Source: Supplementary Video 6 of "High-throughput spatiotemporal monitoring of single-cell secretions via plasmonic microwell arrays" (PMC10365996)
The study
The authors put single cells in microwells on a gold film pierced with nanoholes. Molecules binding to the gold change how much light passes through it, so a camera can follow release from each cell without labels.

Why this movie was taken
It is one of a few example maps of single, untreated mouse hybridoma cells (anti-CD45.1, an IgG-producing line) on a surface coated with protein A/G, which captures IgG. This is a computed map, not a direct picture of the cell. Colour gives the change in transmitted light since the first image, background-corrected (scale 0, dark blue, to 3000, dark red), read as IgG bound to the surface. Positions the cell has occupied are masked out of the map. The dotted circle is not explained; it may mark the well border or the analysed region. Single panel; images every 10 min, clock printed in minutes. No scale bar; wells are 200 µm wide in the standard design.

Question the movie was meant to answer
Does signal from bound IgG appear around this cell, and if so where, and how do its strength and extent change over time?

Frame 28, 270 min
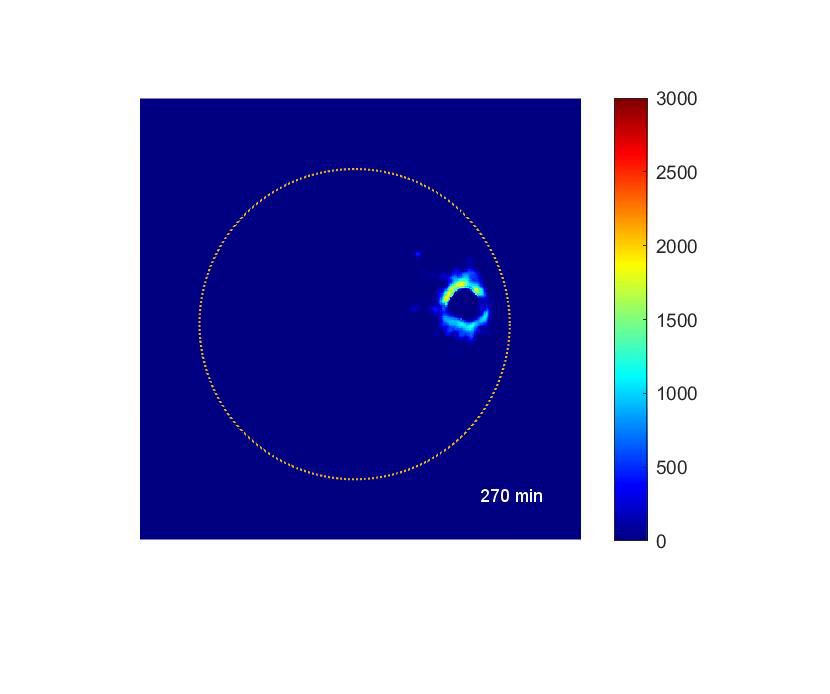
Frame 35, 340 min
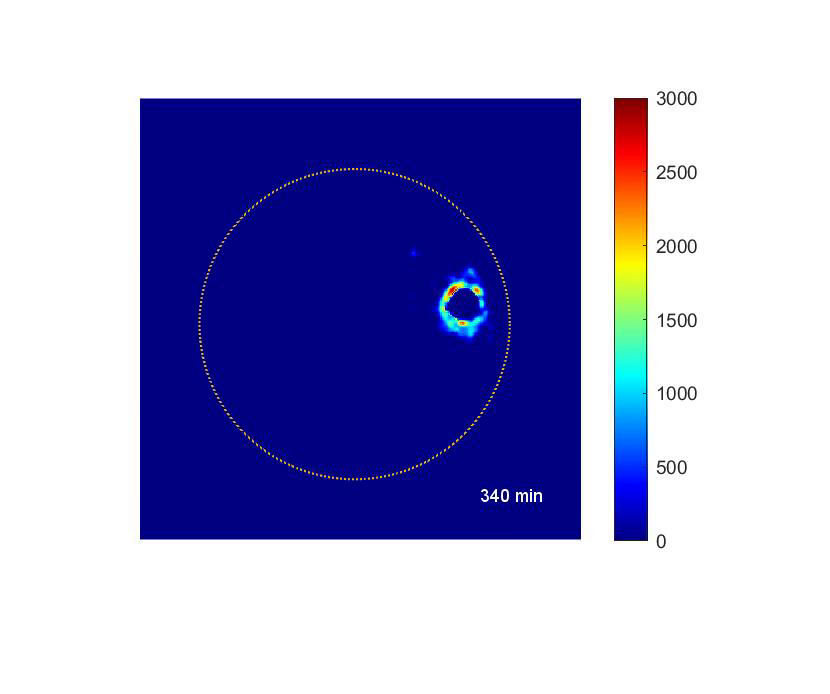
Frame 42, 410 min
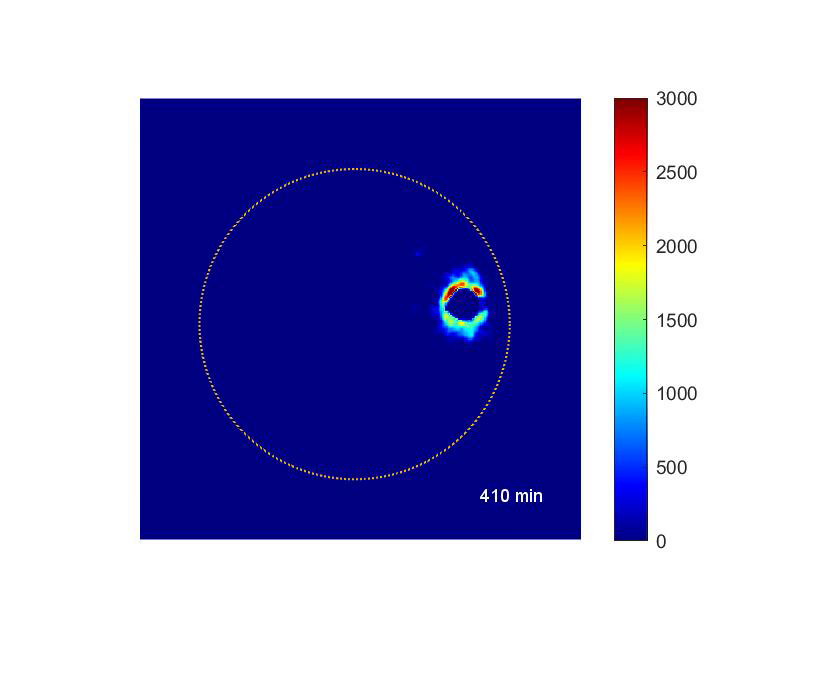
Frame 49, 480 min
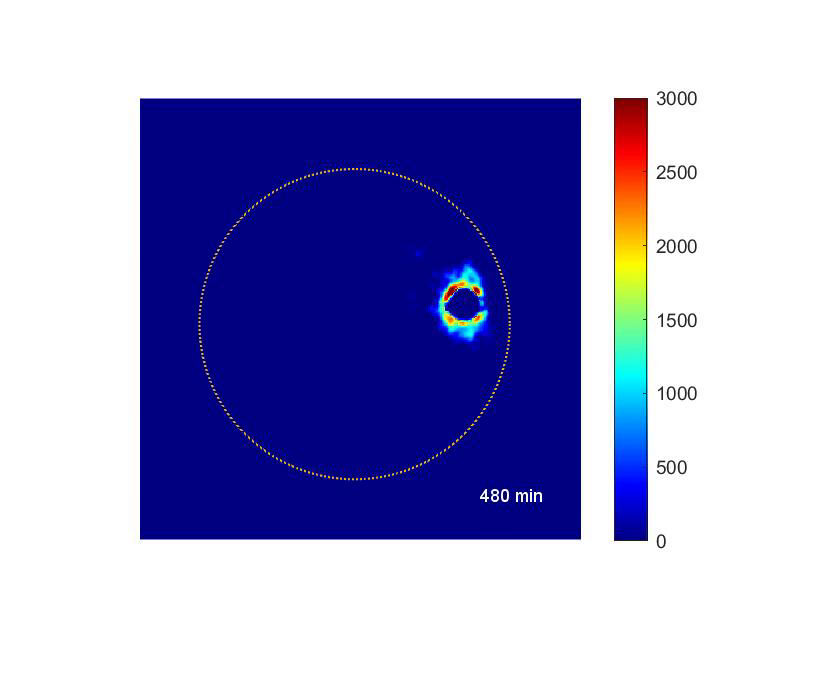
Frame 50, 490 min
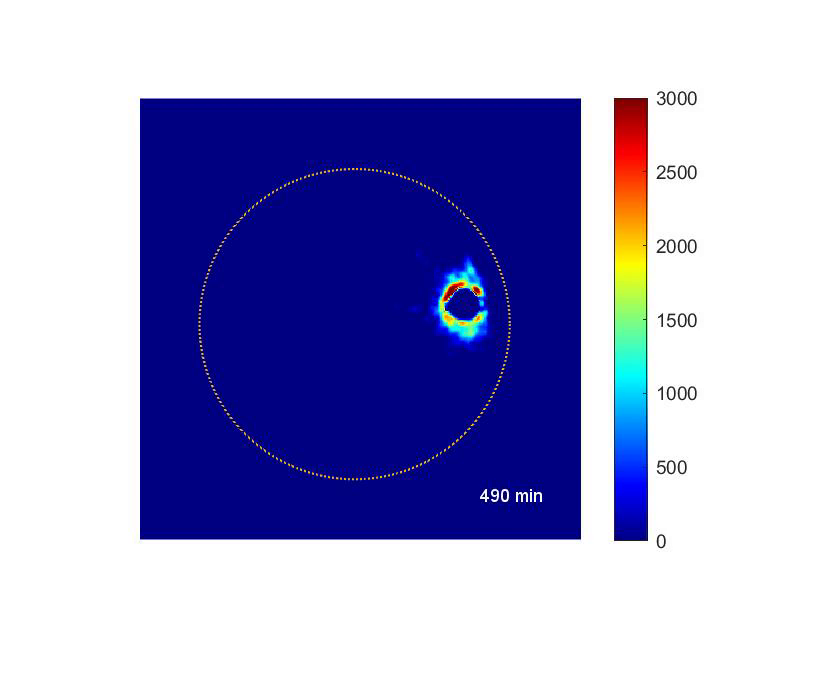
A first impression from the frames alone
The strongest early site collapses and becomes the weakest, while the neighbouring patch takes over. Seen: the circle-facing patch is the brightest site at 20-50 min and exceeds 2,400 at 220-230 min. It is nearly gone by 270 min and later regains only weak, broken signal. Over the same period the patch next to it goes from minor to about 1,700, then to nearly 3,000 by 410 min and stays there. Known: IgG held by protein A/G should not leave one flank in 20-40 min while neighbouring sites gain. Inference: the handover coincides with the cell's interior brightening and its outline enlarging in the companion movie (230-260 min). A reorganised contact area, a cell that rolled slightly, or a mask that moved over the patch could all produce it. A redirected release site explains the gain but not the loss.

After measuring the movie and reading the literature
Vanishing antibody patch is probably a cell-edge artefact
In one cell, a bright 'antibody' spot that seems to vanish from one flank has the wrong sign for antibody and follows small shifts of the cell's edge, while the darkening expected of real antibody keeps growing just outside it.

Antibody caught by protein A/G should accumulate, so a bright rim site that disappears within half an hour needs explaining. In this one cell the map does show it: the circle-facing patch averages 1130 units from 20 to 240 min and 369 afterwards, while the patch beside it rises to about 2000. The first reader saw this correctly.

The companion movie shows the same well as raw light. The map takes the absolute change since the first image, so brightening and darkening look alike. Yet captured IgG darkens this surface: the paper's own calibration images show it (Supplementary Fig. 5), and the group's later paper states it for 850 nm light. The neighbouring patch darkens steadily, to -17 grey levels. The vanishing patch instead brightened, by about 14 levels, and then lost most of that, to about +4. Whatever vanished there was not mainly antibody.

The likely source is the cell's edge. The patch lies just outside the outline, and its map value follows the position of the dark rim (rho -0.78; -0.82 within the first 240 min). Slightly further out, darkening grows from -4.0 to -9.7 to -12.3 over three periods, although the map reads 593, 332, 468. Antibody is therefore probably still accumulating on this flank.

A mask sliding over the patch is the first rival. The outline's right limit there is the same in 20 of 23 early frames and all 25 late ones, and at that limit raw still falls from +13.3 to +3.7. Of 27 patch pixels, 26 light up again later. Brief masking may add to the loss. A redirected release site is not needed: the neighbour shows no step at the handover.

Several points go against a complete account. The frame-1 edge could not be measured, and columns 272-275 are not brighter. My re-run of the recipe gives too shallow a drop, and beyond 18 pixels the flank shows almost no darkening. The movies are compressed and carry an outline. In two other cells fading rim spots lie under the outline, so the effect was repeated in 0 of 2. That the edge retracted and came back is inferred; why it moved is unknown.

Fig. 2e prints the gap, but the text calls the cell relatively symmetric and rules out motility from its centre displacement. Cell motion is already a named confounder in PMC12021086. What remains is a caution: keep the sign of the change, and widen the collar around the mask.

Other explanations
1. Mask advanced over the patch: sole cause about 7%, contributor about 25%. For: mean outline radius on that flank grows 10.6 to 11.5 px; another fading site (x 242, y 163) lies wholly under the outline; the displayed hole is not perfectly cumulative, so temporary masking at f26-34 is possible. Against: right limit in the patch rows is unchanged in 20 of 23 early and 25 of 25 late frames; in the 3 late frames with the mean radius inside its early range (f29, 30, 35) the map is still 557 and raw +4.8; 26 of 27 patch pixels exceed 300 again in f28-50; unmasked raw fell too.
2. Cell rolled, swelled or changed contact: compatible with the best explanation, and could be why the edge moved. Interior brightening is visible. Which of these it was is untested.
3. IgG leaving that flank: under 3%. Against: lost signal has the wrong sign and nearby darkening grows. Not excluded at the patch pixels themselves, where the edge signal dominates.
4. Redirected secretion: under 5%. For: neighbour gains. Against: it darkens from 10-30 min with no step at handover, and 10 of 12 other-than-opposing sectors cannot be singled out because 11 of 12 sectors at radius 16-18 px darken further from f3-25 to f38-50; the exception is the sector at 180 degrees.
5. Overlay or compression: about 5%. For: the positive sign is confined to x 270-271, beside the outline. Against: same sign in all three channels and at matched outline limit.
6. Drift or lamp: under 2% (background 230-232, drift at most 0.1 px).

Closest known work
PMC12021086 (opened, passages) is nearest: same platform, later version. Same: names cell motility as a confounder that can generate high intensity variation, uses a cumulative mask, gives the binding sign at 850 nm. Differs: no collapsing rim site, no reanalysis of this movie. Left as new: only this worked example, one cell, of residue beside the mask imitating a release site. PMC10365996 (opened): source; masks the cell for the same reason. PMC12697793 (opened, passages): polarised IL-6 maps on a nanoplasmonic array; matched passages discuss no edge artefact. PMC10384685: not opened, abstract only, LSPR pillar chip.

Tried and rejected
Mask-only loss. Drift or lamp change. Overlay as source of the positive sign. An apparent 2 px outward step of the outline between f24 and f26 is withdrawn: with all frames, the limit was already 269 px in 20 of 23 early frames. First sign audit stopped at the other movies, repaired in a check. Against my reading: recipe re-run too shallow, frame-1 edge unreliable and columns 272-275 not positive, 16% brightening pixels at f6 and no readable repeat elsewhere. At radius 18-21 px on the same flank raw is about zero (-1.1, +0.3, +2.1), so the growing darkening there is confined to the inner band.

